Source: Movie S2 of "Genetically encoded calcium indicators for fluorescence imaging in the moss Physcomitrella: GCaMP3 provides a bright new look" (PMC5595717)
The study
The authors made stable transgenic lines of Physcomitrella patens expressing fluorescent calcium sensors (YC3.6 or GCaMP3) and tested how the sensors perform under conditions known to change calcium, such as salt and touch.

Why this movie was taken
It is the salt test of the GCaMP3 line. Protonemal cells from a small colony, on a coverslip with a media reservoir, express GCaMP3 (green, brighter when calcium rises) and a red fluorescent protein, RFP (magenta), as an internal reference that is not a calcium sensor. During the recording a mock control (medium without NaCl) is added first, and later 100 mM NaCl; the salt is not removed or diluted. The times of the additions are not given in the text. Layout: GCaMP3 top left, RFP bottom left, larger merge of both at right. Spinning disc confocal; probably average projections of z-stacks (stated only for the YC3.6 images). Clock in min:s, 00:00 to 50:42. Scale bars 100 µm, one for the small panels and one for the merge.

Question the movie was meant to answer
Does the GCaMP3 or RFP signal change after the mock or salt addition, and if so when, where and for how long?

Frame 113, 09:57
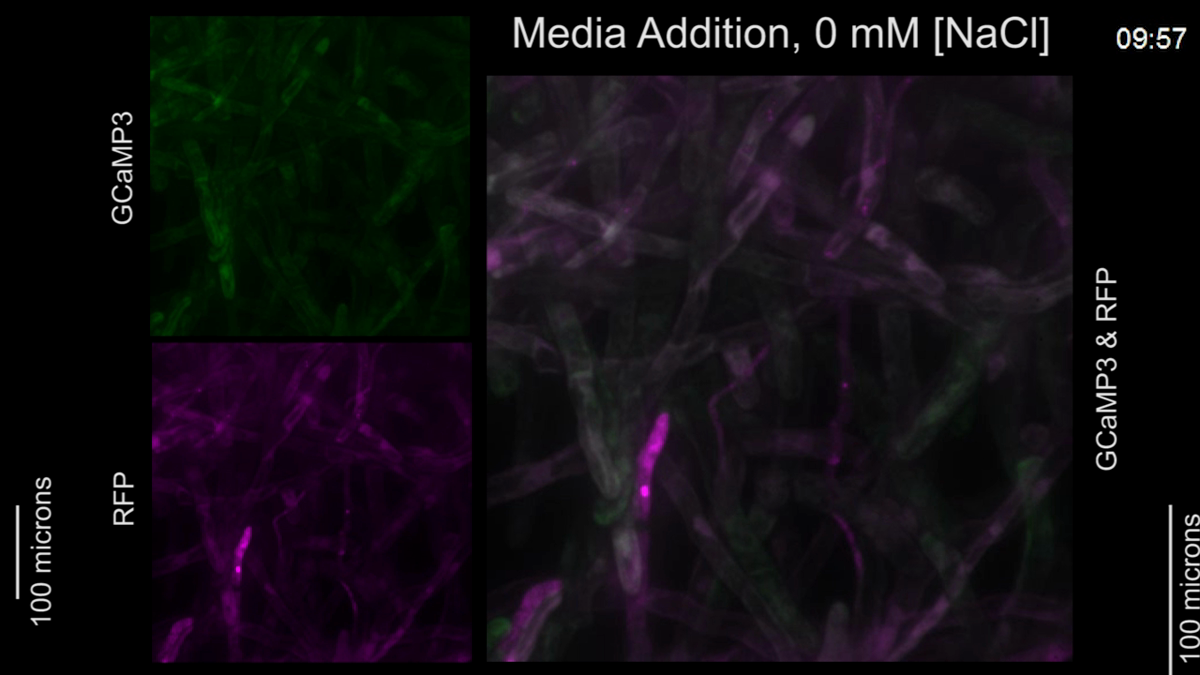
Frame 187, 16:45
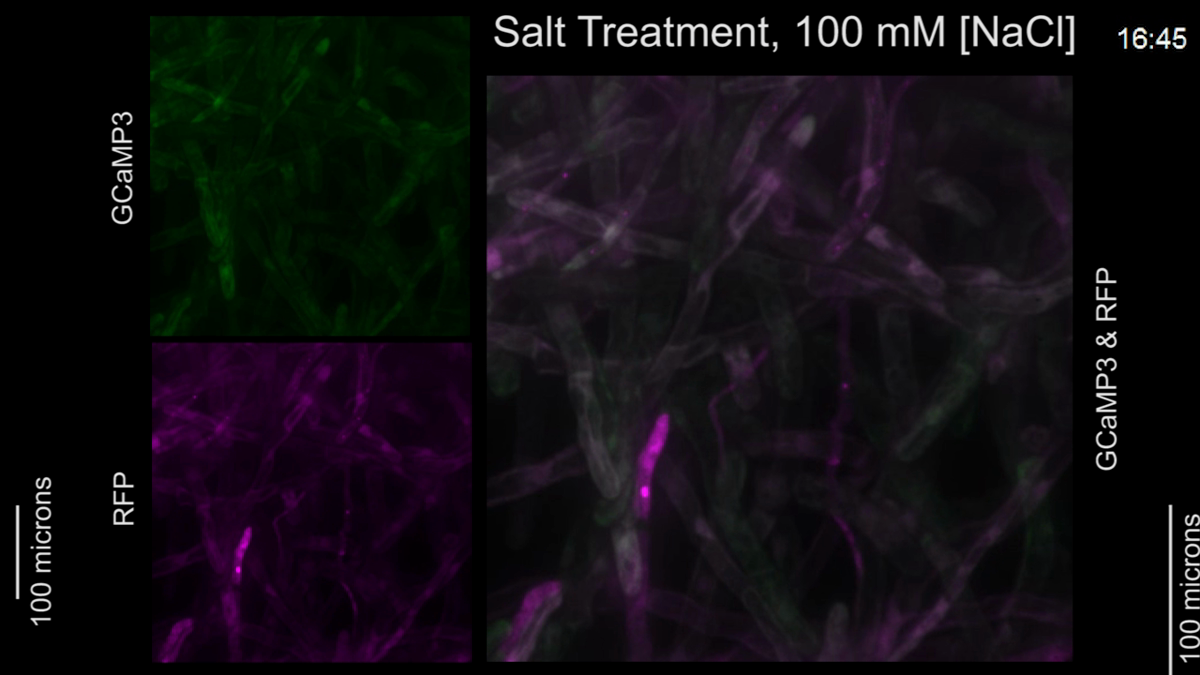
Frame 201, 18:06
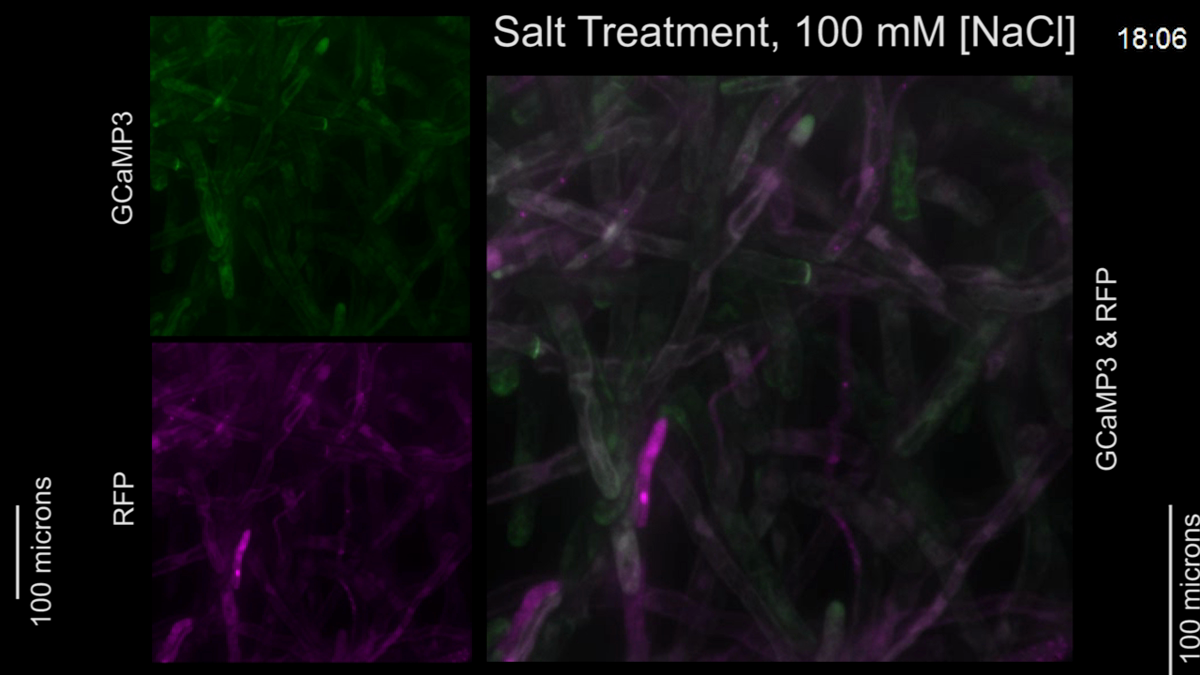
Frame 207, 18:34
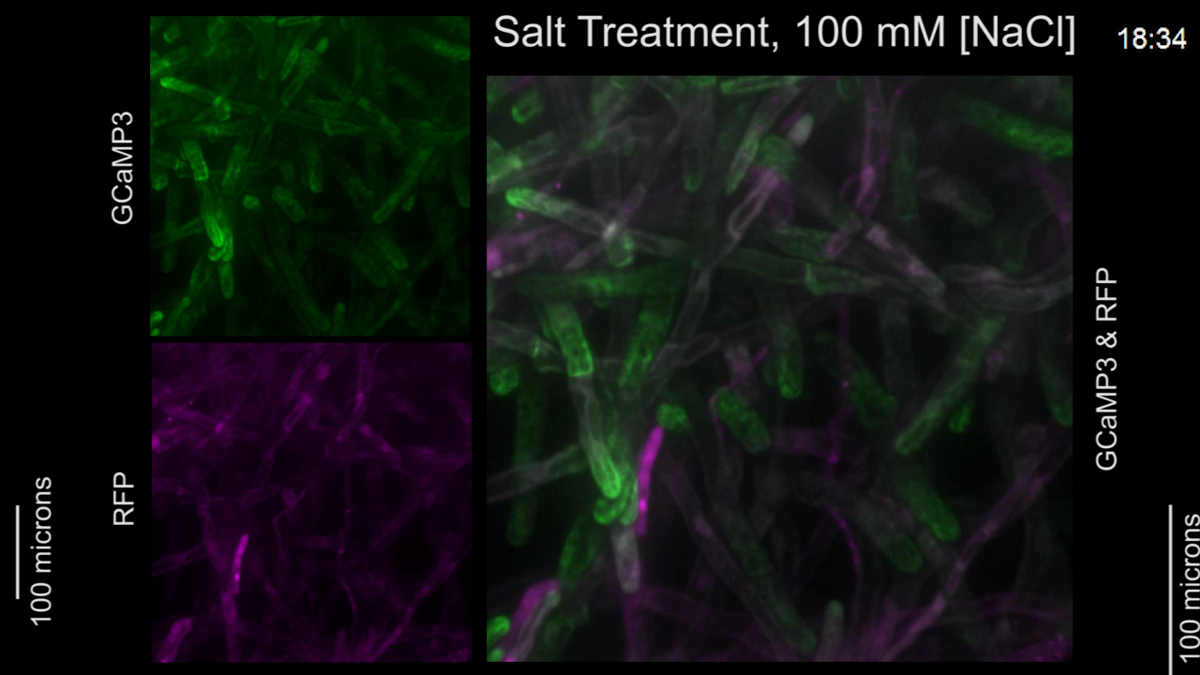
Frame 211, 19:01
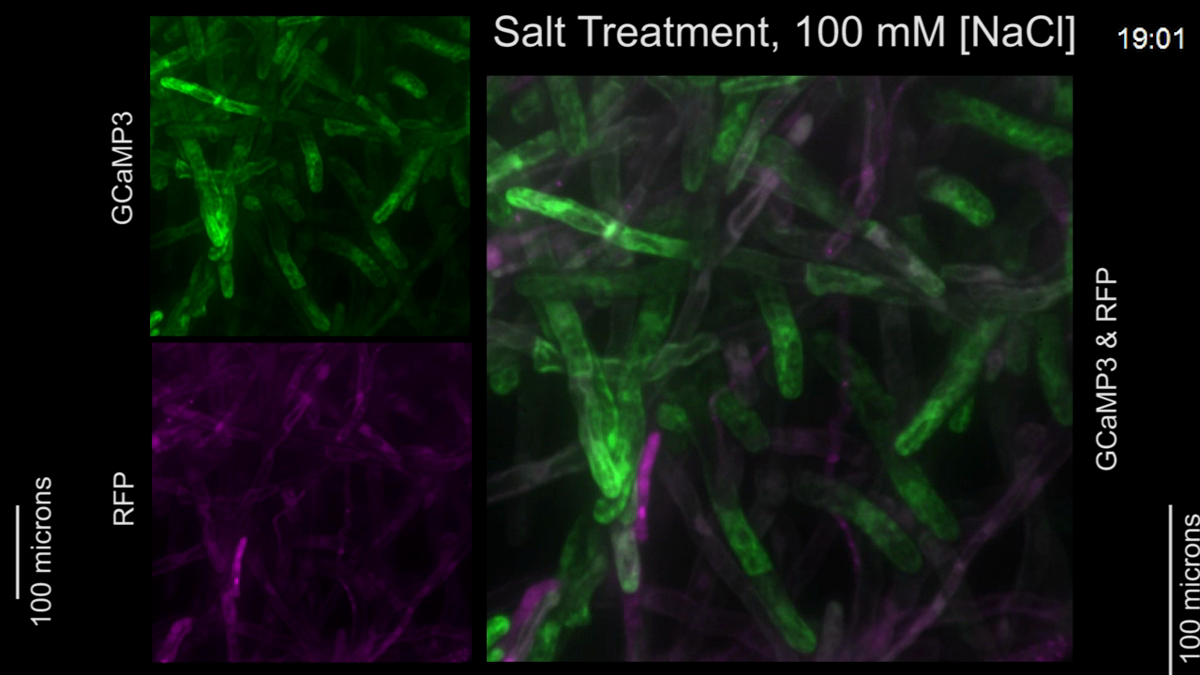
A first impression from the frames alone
Fixed-order relay across a cross wall with a one to two minute lag, reversed only during salt. Seen: the first segment fires before the second in five rounds (first at 05:26, 13:08, 31:14, 37:07 and 44:49), the second following about one to two minutes later, and a sixth first-segment rise starts at 50:42. In at least two rounds the second segment starts beside the shared wall. During salt the order reverses. The lag is far longer than the time a signal takes to cross a cell in this movie at about 2 to 3 µm/s, so simple calcium spread through plasmodesmata does not explain it. Inference: a slow messenger, wall-space signal or mechanical/turgor coupling links neighbours, or two clocks are phase-locked.

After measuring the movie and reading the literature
Two moss cells pulse in order, salt excepted
In one moss filament, two touching cells pulsed with calcium about every seven and a half minutes, the lower one first in all five complete rounds outside the salt response; whether the first cell sets off the second, or two similar clocks merely stay in step, was not tested.

The tests that would settle cause, killing the first cell or blocking the routes across the wall, cannot be run on this movie, and the one statistical test of coupling tried did not reach significance. What follows is an observation on one pair of cells.

At the lower right, two adjoining cells of a thin filament pulse with calcium about every seven and a half minutes. Along a straightened filament sampled at 114 time points 27 s apart, the lower cell, A, rises before the upper cell, B, in five of five complete rounds outside salt. In the single salt round B leads by about half a minute. The order survives local background subtraction and different rise thresholds, and RFP shows no matching pulses.

The lag needs splitting. The one-to-two-minute figure is largely a whole-cell one. Measured across the wall it is 0.74, 0.40, 0.52, 2.39 and 1.75 min: one to two time points in three rounds, about two minutes in two. In rounds 2 and 3 A's rise creeps toward the wall at only 0.8 and 0.65 µm/s. The argument that the lag is too long for calcium spread therefore fails there. In rounds 4 and 5 A is nearly synchronous and the long pause stands. B's wall end is first in four of five rounds, but by less than one time point, and round 2 does not show it.

Is B triggered by A? The pair correlates at 0.79, above all 201 distant active patches (at most 0.62). Against this, shuffling intervals gives p = 0.075 and independent clocks keep the order in 13-15% of simulations. I put a slow wave from A into B at about 45%, two clocks in step after the salt response at 35%, and a shared driver at 17%. The salt reversal is one event and probably reflects each cell sensing salt itself.

The other two movies show no repeated ordered pair, but neither is a fair test.

The whole letter, its methods, legends and Figure 1c,d give only field averages. The kind of event is known: PMC12944216 reports slow spontaneous waves within and between adjacent moss cells, while under chitin neighbours did not oscillate together, which counts against a general relay. PMC10434737 reports evoked waves passing between cells at about 5 µm/s. What remains is one pair with a recurrent order and a variable pause at its wall.

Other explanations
1. Two uncoupled clocks of similar period, put in step by the shared salt response (about 35%; inferred). For: similar intervals with 6% CV; p = 0.075; 13-15% of simulated independent runs keep the order. Against: A-first returned in the first round after the salt reversal (A interval 10.75, B 11.69 min), and the pre-salt rounds need their own coincidence.

2. A shared driver below the frame or in the wall space acting on each cell in turn (about 17%; inferred). For: A is cut by the edge, and its rise enters from that edge in rounds 2-3. Against: no distant patch follows the rhythm. If the driver is the next cell down, this merges with the main explanation.

3. Artefact from overlap, blur, focus or repeated frames (about 3%). Overlap explains the 23.5-min event, but the order survives local background subtraction, RFP is steady, and B is dark when A peaks in rounds 4-5.

Salt reversal, 1 of 1 round: probably each cell sensing salt for itself (inferred); n = 1 cannot show that salt reverses a relay.

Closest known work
PMC12944216 (opened, read in part), nearest. Moss protonema with GCaMP6f at 1 frame per s. Same: spontaneous waves "traveled slowly within and between cells", "perhaps through plasmodesmata or apoplastic mechanisms"; tip waves reach subapical cells over about 1 min; each cell has a characteristic interval. Different: under chitin, adjacent regions did not oscillate together and wave start and direction varied. This speaks against a general fixed-order relay. Left as new: one pair in which the order recurred in 5 of 5 rounds, with a pause of 0.4-2.4 min at the shared wall; I did not find that in the passages read.

PMC10434737 (opened, passages read). H2O2-evoked GCaMP3 waves pass cell to cell along protonema at about 5 µm/s, in either direction. Different: evoked, not recurrent, and faster.

PMC9586480 (not opened; abstract). Amino acids in the wall space drive calcium waves through GLR3.3 in plants; a possible mechanism only.

Galotto et al. 2020 was seen only as a citation and not read.

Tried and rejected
- My earlier claim that B starts at the wall in all five rounds: withdrawn. After local background subtraction it is 4 of 5, all below one time point.
- My earlier claim that A's wave travels in rounds 1-3: narrowed to rounds 2 and 3.
- Overlap or blur as the source of the order: rejected for the five rounds, accepted for the 23.5-min event.
- Field-wide rhythm: rejected (distant patches at most 0.62).
- A third coupled cell: hooked cell at most 0.52 with B at an edge lag; two nearby cells 0.22 and 0.46 with A, 0.18 and 0.39 with B. Not supported.
- Statistical proof of coupling: failed (p = 0.075). The 0.93 interval correlation rests on the shared salt gap and is not used as evidence.
- S3 raster: dominated by probe movement, not used.

